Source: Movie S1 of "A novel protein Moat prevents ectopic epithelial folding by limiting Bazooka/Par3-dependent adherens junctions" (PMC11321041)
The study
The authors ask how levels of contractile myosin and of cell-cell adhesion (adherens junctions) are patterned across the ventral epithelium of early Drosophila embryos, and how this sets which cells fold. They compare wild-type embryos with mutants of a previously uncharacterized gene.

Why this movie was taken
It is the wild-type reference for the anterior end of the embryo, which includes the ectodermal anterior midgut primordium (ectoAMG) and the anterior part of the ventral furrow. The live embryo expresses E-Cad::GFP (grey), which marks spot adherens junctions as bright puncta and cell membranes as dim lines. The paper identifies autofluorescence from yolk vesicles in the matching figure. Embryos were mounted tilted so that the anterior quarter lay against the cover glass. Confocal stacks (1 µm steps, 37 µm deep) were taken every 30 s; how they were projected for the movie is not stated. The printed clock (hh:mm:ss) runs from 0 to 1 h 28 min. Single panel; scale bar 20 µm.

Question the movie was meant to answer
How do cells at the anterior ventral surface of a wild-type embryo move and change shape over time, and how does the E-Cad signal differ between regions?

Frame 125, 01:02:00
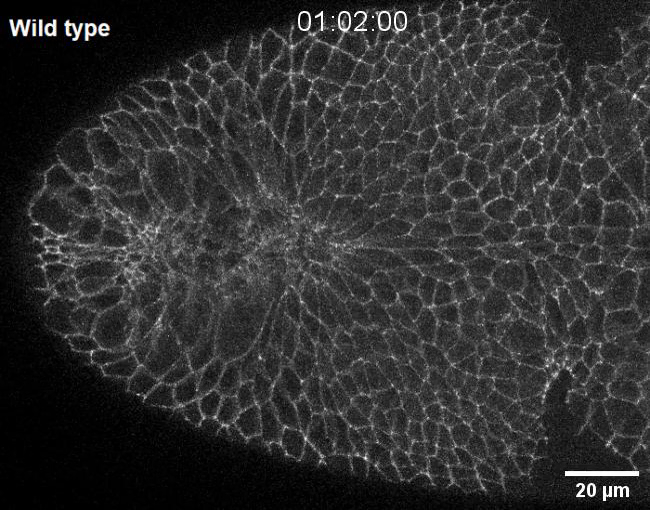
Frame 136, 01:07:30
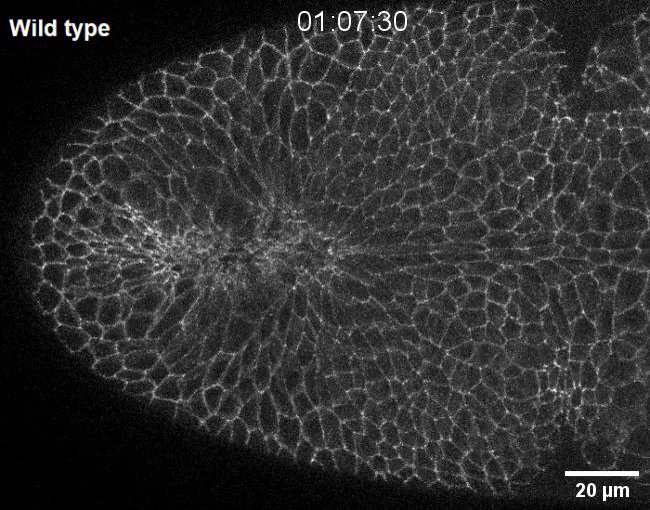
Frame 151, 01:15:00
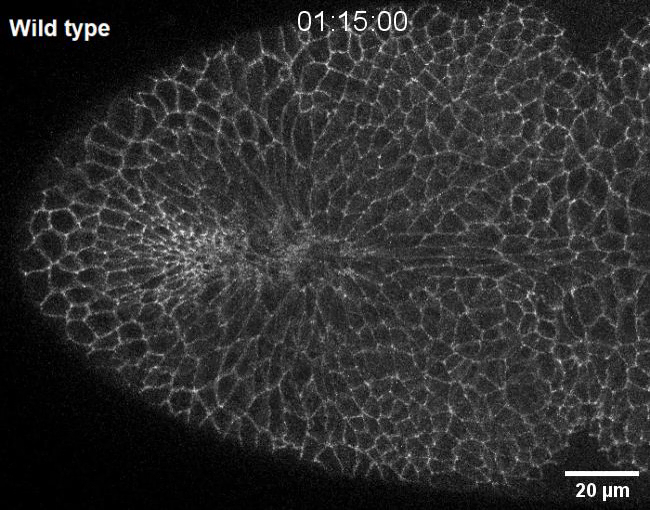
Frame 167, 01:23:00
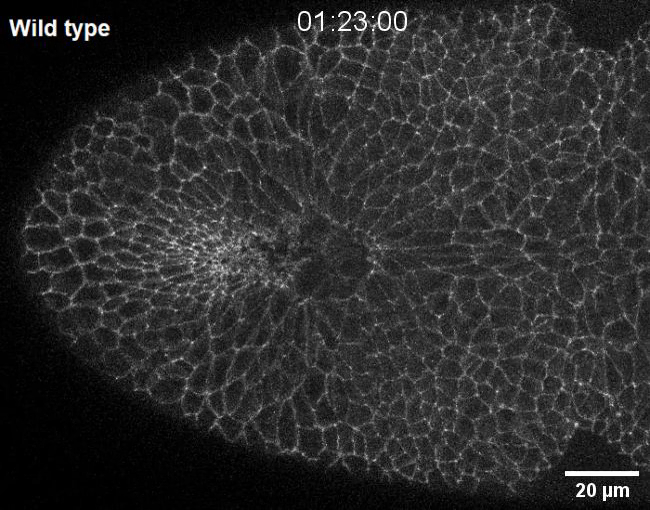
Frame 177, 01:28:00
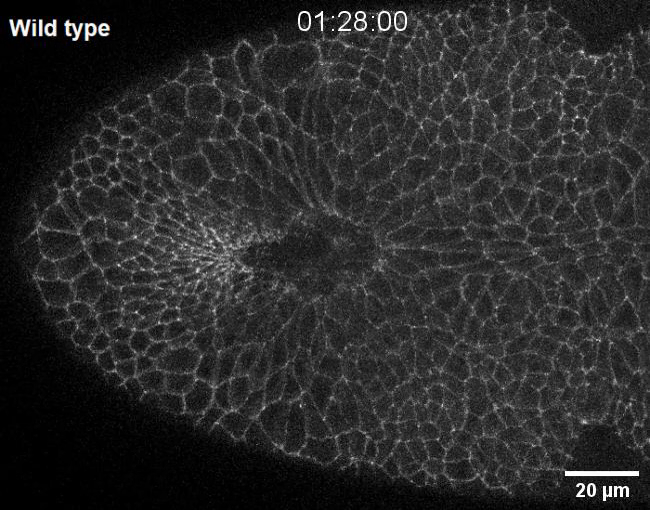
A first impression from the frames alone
Rounded dark profiles precede rapid opening of the cavity: mitosis might help invagination rather than only pause it. Seen: rounded, weakly outlined profiles appear from about 1:19 and enlarge to a group about 20 µm across by 1:23. The cavity then opens and merges through this area by 1:28. No cytokinesis is resolved. Known: mitotic entry can reverse apical constriction in some fly epithelia, but in the tracheal placode mitotic rounding accelerates invagination. Inference: the pause in midline shortening and the opening that follows could be two phases of one rounding event. The profiles could also be pit floor seen at depth.

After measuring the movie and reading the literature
Closing gut primordium re-widens as round profiles appear
In the one wild-type fly embryo filmed, the shrinking patch of gut-forming cells stops shortening and becomes about a quarter wider while large round cell-like shapes appear in it and before a dark gap opens beside them; that these are dividing cells, or that they help the tissue go in, is untested.

The decisive tests are missing. No chromosome marker, x-z view or block of mitosis exists for this embryo, and there are 0 independent wild-type repeats. What follows is from one embryo.

The finding concerns the end of surface closure of the ectoAMG. Round dark profiles are there. I followed two, from about 76 min, slightly before the reader's time; each reaches about 100 µm², roughly 11 µm across. Peak size and later core intensity overlap those of large round cells elsewhere, and they are brighter than the gap that opens afterwards. One of the two shows its own curved outline, and the patch is later crossed by bright interfaces. Against a cell-rounding reading: none of the candidate segments passes the roundness filter used for the control cells, outline contrast is no better than in ordinary neighbours, the lower disc is not dark at first, the rear one shrinks again after f162, and no division was followed. I still favour expanding, possibly mitotic cells at about 50%, over an uncovered pit floor or passive exposure.

The pause is real and has a second half. Front-rear length falls to about 53 µm by 73 min and stays there to 87 min. Width, which had fallen to 30 µm, rises to almost 38 µm by 85 min (second track set). Ectoderm behind widens 3 µm while the patch widens 7 µm, and the head in front narrows 9 µm. So part of the widening is shared with neighbours. The rise starts between 73.5 and 76.5 min, as the profiles become traceable, so which leads is unresolved.

Whether mitosis helps the tissue go in cannot be told. Shortening does not resume before the movie ends and width reverses. Nor is the gap final: in S2, the same embryo, it nearly closes before another, more anterior gap grows. The moat mutant opens a slit without round profiles, but by another fold.

The paper describes this patch as a circular boundary whose area gradually decreases and leaves a temporary opening. It does not describe round cells here or the re-widening in the passages read. Mitosis-assisted invagination is stated for trachea, and loss of E-Cad in rounding cells for the wing. What is left as new is a coincidence in one embryo: re-widening during a length plateau, with two enlarging profiles. Cause and mechanism are untested.

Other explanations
(1) Deeper pit floor or basal bodies of interphase ectoAMG cells uncovered as cells sink (~28%). FOR: authors describe this region as a temporary circular opening left after internalization; low E-Cad; irregular outlines; a pit floor would also be cell-like in intensity. AGAINST: discs start small and enlarge individually, one with its own outline; later subdivision. (2) Walls relax or are pulled by outside tissue, and the exposed cells expand passively (~17%). FOR: head narrows 9.3 µm, ectoderm behind also widens 3 µm, tissue drifts backward; width begins rising no later than the profiles appear. AGAINST: patch widens more than the rear band. (3) Loss of E-Cad and delamination without mitosis (~3%). FOR: low E-Cad. AGAINST: later bright interfaces. (4) Focus shift or bleaching (~2%). AGAINST: frame median falls smoothly with no step.

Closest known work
Nearest opened: PMC6707767 (tracheal trachealess paper). Same: large round or mitotic cells in an invaginating fly placode; it states that mitosis accelerates or can drive tracheal invagination, citing Kondo and Hayashi 2013 (original not opened), and that other epidermis returns flat after mitosis. Different: histone marks the mitotic cell, genetic tests exist, tissue is trachea. PMC11321041 (source; opened): same embryo and the temporary circular opening; says the area gradually decreases and does not describe round cells. PMC7132200 (wing disc; opened): E-Cad falls as cells round for mitosis and re-forms afterwards; no invagination. PMC7054018 (gastrulation review; opened by keyword): only a tribbles reference returned. PMC9262390 (head mitotic domains; abstract opening only, not opened). Ten searches or fewer found no paper on these cells in ectoAMG. Left as new: only the transverse re-widening during an AP plateau in 1 embryo, coincident with 2 followed round profiles. Literature on reversal of apical constriction at mitosis was not found openly.

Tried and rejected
Threshold area (0.85 of median) picked lateral cells in most frames before f167, so it was not used for onset, and an earlier '50 µm² at f166' value belonged to such a cell. Radial profiles at hand-placed centres were unreliable: several control positions missed a cell. Ring/core contrast was dropped as evidence for cell outline because ordinary nearby segments score alike. Reading the rear rim's backward motion as cavity opening was rejected: the front fan moves equally and AP distance is constant. The claim that profiles precede widening was dropped: order is unresolved. S2 as a repeat was rejected: same embryo. Whole-field widening explains at most part: rear band +3 of 7 µm. The moat slit as a negative control for mitosis was rejected because the fold differs.

